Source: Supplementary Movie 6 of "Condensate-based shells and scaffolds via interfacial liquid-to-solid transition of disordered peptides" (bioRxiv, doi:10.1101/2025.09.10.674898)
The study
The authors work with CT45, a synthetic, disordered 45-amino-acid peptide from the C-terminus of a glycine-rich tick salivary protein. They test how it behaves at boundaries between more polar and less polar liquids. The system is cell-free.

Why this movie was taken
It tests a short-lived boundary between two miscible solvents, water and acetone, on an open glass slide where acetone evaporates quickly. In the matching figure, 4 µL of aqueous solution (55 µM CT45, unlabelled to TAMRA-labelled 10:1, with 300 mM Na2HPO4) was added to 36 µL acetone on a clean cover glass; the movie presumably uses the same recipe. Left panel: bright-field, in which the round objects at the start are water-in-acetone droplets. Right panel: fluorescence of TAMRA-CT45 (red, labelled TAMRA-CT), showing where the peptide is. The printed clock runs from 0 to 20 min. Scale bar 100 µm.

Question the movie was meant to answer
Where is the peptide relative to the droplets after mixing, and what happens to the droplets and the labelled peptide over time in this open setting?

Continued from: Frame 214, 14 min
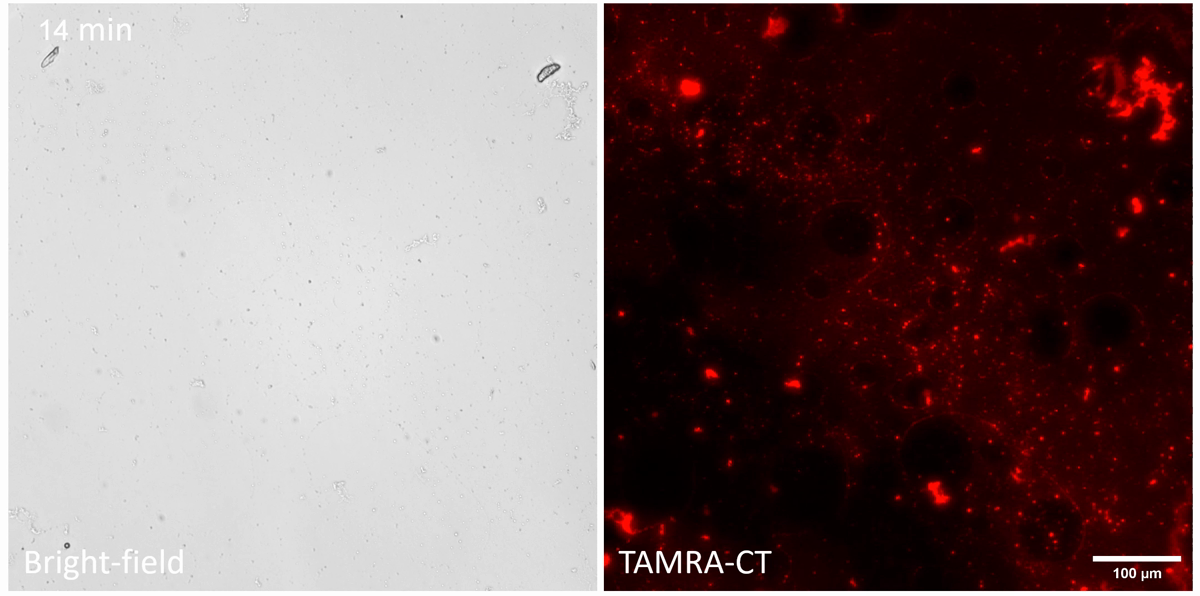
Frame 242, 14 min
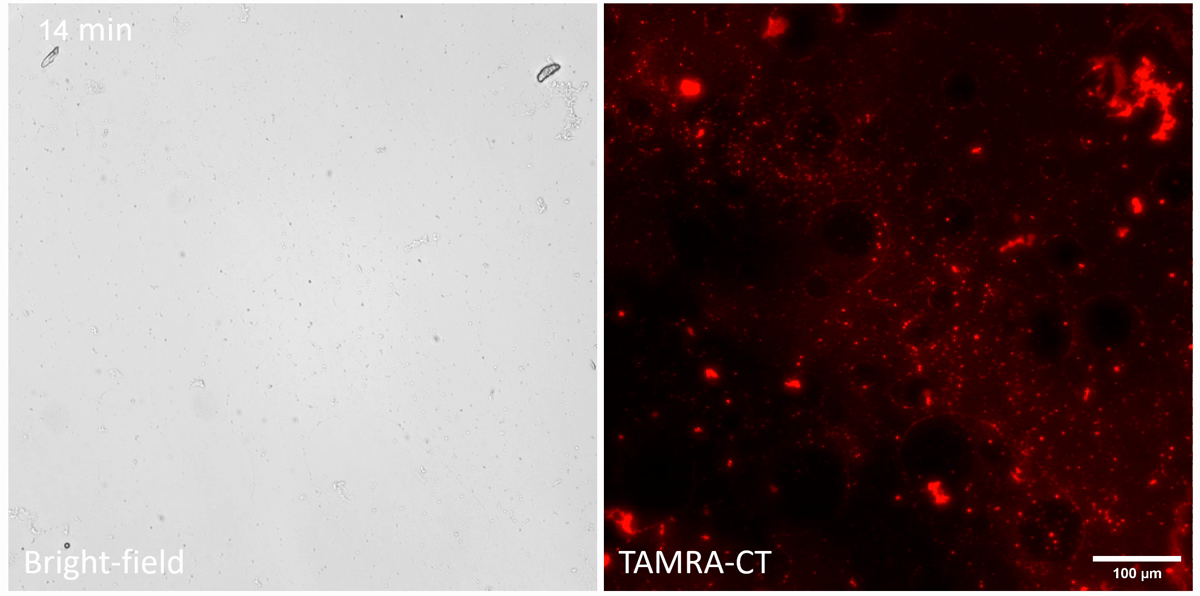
CT45 and the film around it show no resolvable change: the clock still reads 14 min, and every lump, particle and disc keeps its place. This is probably the same recorded time point held on screen, so it does not mean that the flow has stopped.

The bright-field view does help explain the stiff aggregates. The branched mass and the crooked strand, both rich in TAMRA-CT45, look granular or beaded there, like many small bodies stuck together. Larger lumps may therefore have grown by small peptide particles adhering without fully fusing, which would explain why they keep irregular outlines. Residual liquid character within single grains cannot be excluded.

Not everything refractile is peptide: one sharply outlined bright-field body has no matching bright TAMRA-CT45 lump, so it is probably debris or a salt crystal.

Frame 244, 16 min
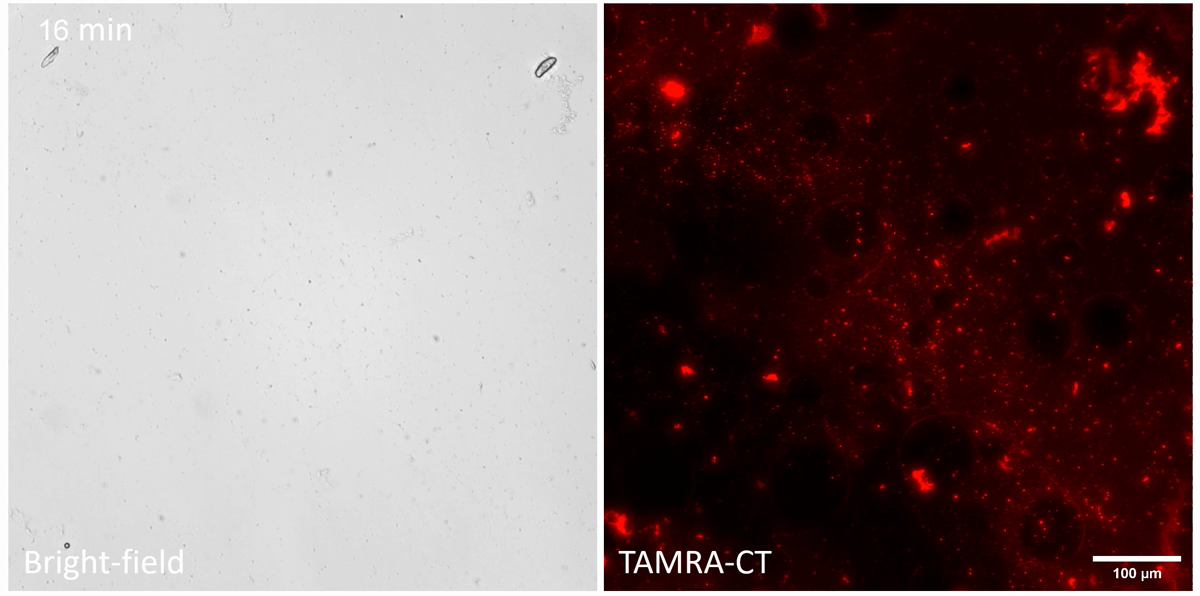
CT45 shows no clear new condensation, fusion or rounding, and the wet film now carries its aggregates unevenly. On one side of the field the TAMRA-CT45 lumps speed up, most drifting about 20 to 28 µm in two minutes, while on the other they slow slightly to about 14 µm and the branched mass moves only 8 to 10 µm. Evaporation probably drives this flow. The branched mass may lie in a slower part of it or drag on the glass. The large lump near the lower corner again lags, moving about 7 µm.

Two peptide layers now separate clearly. The row of particles beside one disc has moved together into the disc's outline, while a faint peptide arc remains at the margin it left. The row therefore floats, and the arc is probably remnant coat stuck to the glass. Its intact spacing fits smooth flow carrying neighbouring particles together, so it needs no bonds between them. The discs themselves do not move or deflect the row, which further supports footprints over deep solvent pockets.

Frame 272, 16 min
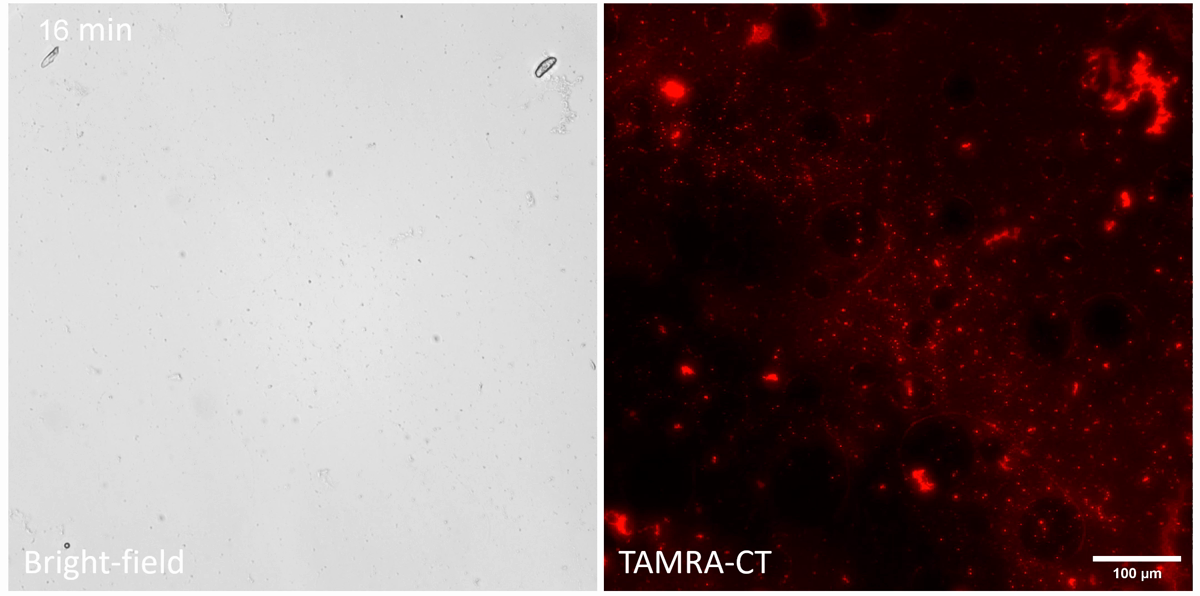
CT45 and the film around it show no resolvable change: the clock still reads 16 min, and every lump, particle, arc and disc keeps its place. This is probably the same recorded time point held on screen, so it does not mean that the flow has stopped.

The peptide-poor discs do add a detail to the footprint reading. In the clearest pair, TAMRA-CT45 signal is lowest at the centre and rises gradually outward, and a faint arc lies just outside the dark core of one of them. A droplet resting on the glass could leave this pattern if it shielded the surface beneath it and its peptide coat stuck at the contact line. The graded edge might mean that peptide later adsorbed inward from the margin, or that the contact line crept as the droplet was lost. Blurred light from the surrounding haze could produce a similar gradient.

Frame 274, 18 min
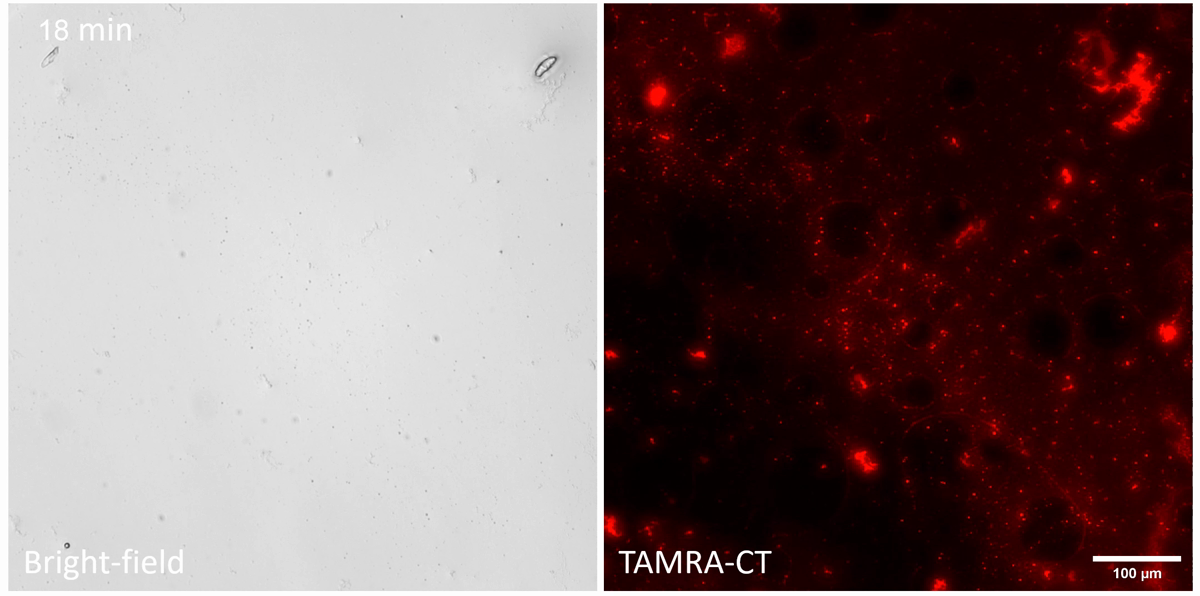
CT45 shows no clear new condensation or fusion, but its aggregates are now carried much faster. Most lumps move roughly 15 to 90 µm in two minutes, all broadly toward the same side of the field but at very different speeds. Evaporation probably drives this uneven flow. Bright-field shading has appeared around the refractile body, perhaps because the thinning film's surface now bends around it.

The branched mass moves about 35 µm and turns, so it is not firmly anchored. Its arms also change their relative positions, perhaps by bending or tilting, so it is cohesive but not necessarily rigid. The crooked strand tilts without breaking. The slow lump near the lower corner has also shifted, toward the edge of the field.

The peptide-poor discs and faint arcs stay in place. The row of particles that lay within one disc has passed out on its far side, and a bright particle has left another, exposing its dark centre; both again fit floating aggregates passing over footprints on the glass. The refractile body, which had drifted with the flow until 16 min, now stays put while the peptide mass moves away. The two are therefore separate objects, and the thinning film has probably grounded the refractile one first.

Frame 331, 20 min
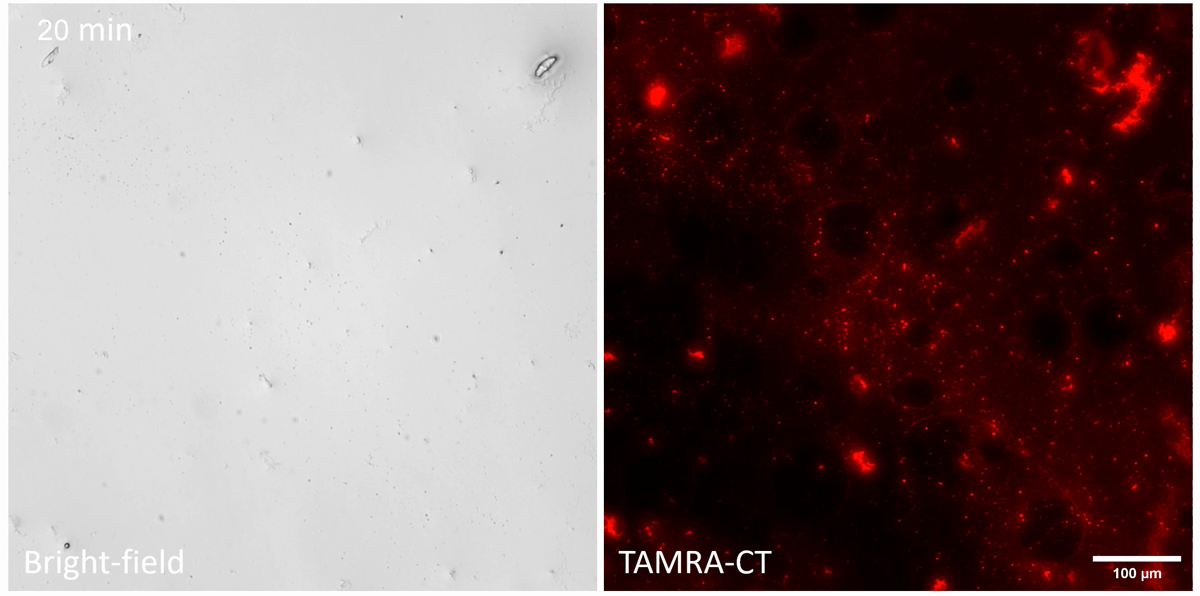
CT45 aggregates have nearly stopped travelling, only two minutes after their fastest drift. Nearly all TAMRA-CT45 lumps, the branched mass, the crooked strand and even the small particle groups beside the discs keep their places. A few particles, including one within a disc, still shift by about 4 µm.

The film has probably thinned until aggregates span it and are held against the glass by drag and surface tension. In support, several peptide lumps and spots have gained contrast and local shading in bright-field, as the refractile body did at 18 min, perhaps because the liquid surface now bends around them. A slight focus change could contribute. Whether the slide is fully dry is unclear, and no spreading salt crystals are visible.

The peptide therefore ends not as a coat on droplets but as scattered particles and irregular aggregates, with haze and faint arcs probably adsorbed to the glass. The dark discs still record where peptide adsorption was probably blocked.

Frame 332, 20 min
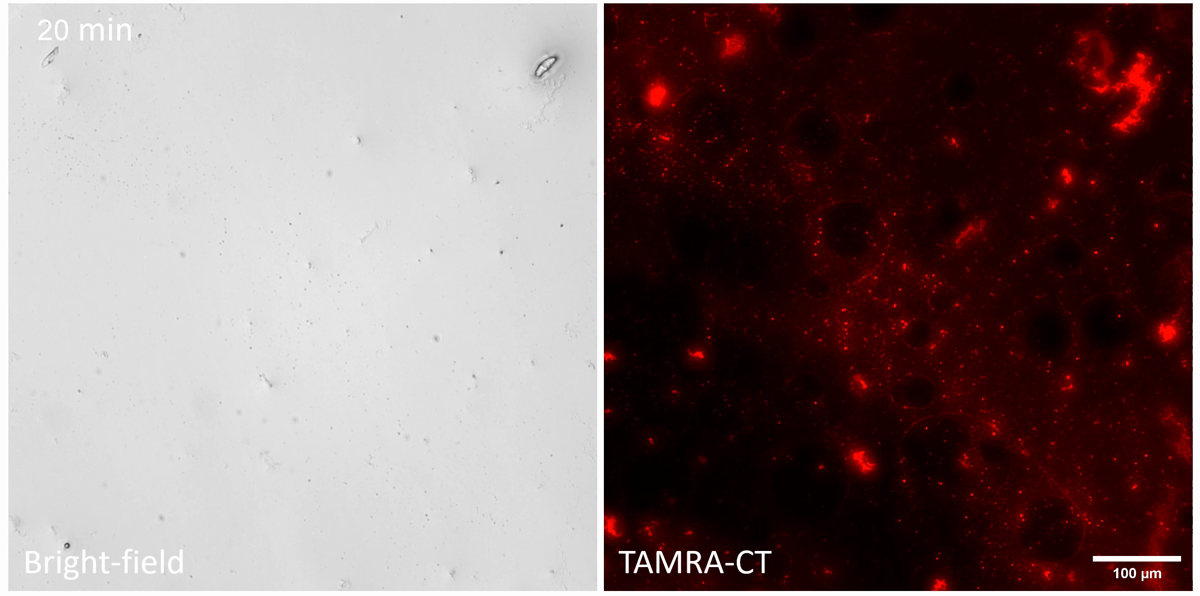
CT45 and the film around it show no resolvable change: the clock still reads 20 min, and every lump, particle, arc and disc keeps its place. This is probably the same recorded time point held on screen, so it adds no evidence that the aggregates are permanently stuck. My 20 min claim that they are held against the glass rests on a single two-minute interval; slackening flow in a still-wet film would look similar.

The final pattern does show that the peptide is spread unevenly on a larger scale. Toward one lower corner, both the TAMRA-CT45 haze and the small particles are sparse, although several bright lumps lie there. Uneven illumination could dim the haze, but the bright lumps make it a poor explanation for the missing particles. Less peptide probably condensed or adsorbed there, or flow carried small particles away. The movie cannot tell whether the lumps and particles would redissolve in fresh water.

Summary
CT45 is a flexible, disordered peptide that can settle where two liquids meet, so its location depends on that boundary surviving. Phosphate probably salts water out of acetone, giving temporary droplets. At 0 min TAMRA-CT45 already coats these droplets as smooth rims, brightest on the largest, about 85 µm across. By 2 min peptide has gathered into dense clusters; rims on the largest droplets have lost more than half their signal while mid-sized rims remain, and the smallest droplets have become fewer. By 4 min the round droplets and their continuous coat have broken down into irregular pools, with peptide spread through them and left as grains, strands and faint arcs on the glass. Acetone evaporation is the likely cause.

By 6 min the pools have given way to roughly a thousand small peptide particles and larger irregular aggregates, probably through concentration of peptide and salt, through coat fragments carried by flow, or both. From 8 to 18 min the main change is transport: floating aggregates drift in changing directions, fastest between 16 and 18 min, with local gathering, little rounding and no clear fall in particle number. By 20 min they have almost stopped, probably as the film thinned. Dark discs and faint arcs stay fixed on or near the glass.

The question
The movie answers the question clearly for location and overall fate, but only partly for mechanism. The 0 min frame shows CT45 concentrated at the droplet boundary, with much weaker signal inside and outside. The 2 min frame shows coat and clusters together; at 4 min the droplets and their continuous coats are gone. The coat is therefore short-lived in this open setting. In the paper's slow-evaporation movie, a different preparation with dextran, CT45 instead ends after 3 h as a connected network, which fits evaporation speed mattering but is not a matched control. The 6 to 20 min frames show that the peptide outlasts the droplets as particles, irregular aggregates and haze. The collapse and the first adsorption fell between or before frames. Evaporation is inferred, no peptide-free or no-phosphate control is shown, and the images cannot establish whether the coats or particles are liquid, gel or solid.

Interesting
First, peptide-poor discs from 6 to 20 min match the positions of nearly all larger droplets at 0 min (17 or 18 of 19 measured, against about one in eight random positions), and particles float across them. Droplets probably shielded the glass from peptide adsorption; I am confident they are footprints, less so of the cause. Rinsing the slide, or repeating on passivated glass, would test this.

Second, the condensed peptide takes two forms, small round spots and irregular, beaded lumps that persist without rounding. The lumps may be small particles that stick without fusing, perhaps seeded by old coat fragments. Condensates of the parent tick protein age from liquid to gel (PMC11794139), so early stiffening is plausible. Confidence is moderate. Photobleaching recovery, faster imaging and redissolving in fresh buffer would test it.

Third, larger droplets carry brighter rims at 0 min. Supply of peptide per unit surface may limit the coat, but deeper shells also look brighter edge-on, so confidence is low. Confocal sections of droplets of different sizes, over a range of peptide concentrations, would separate these.

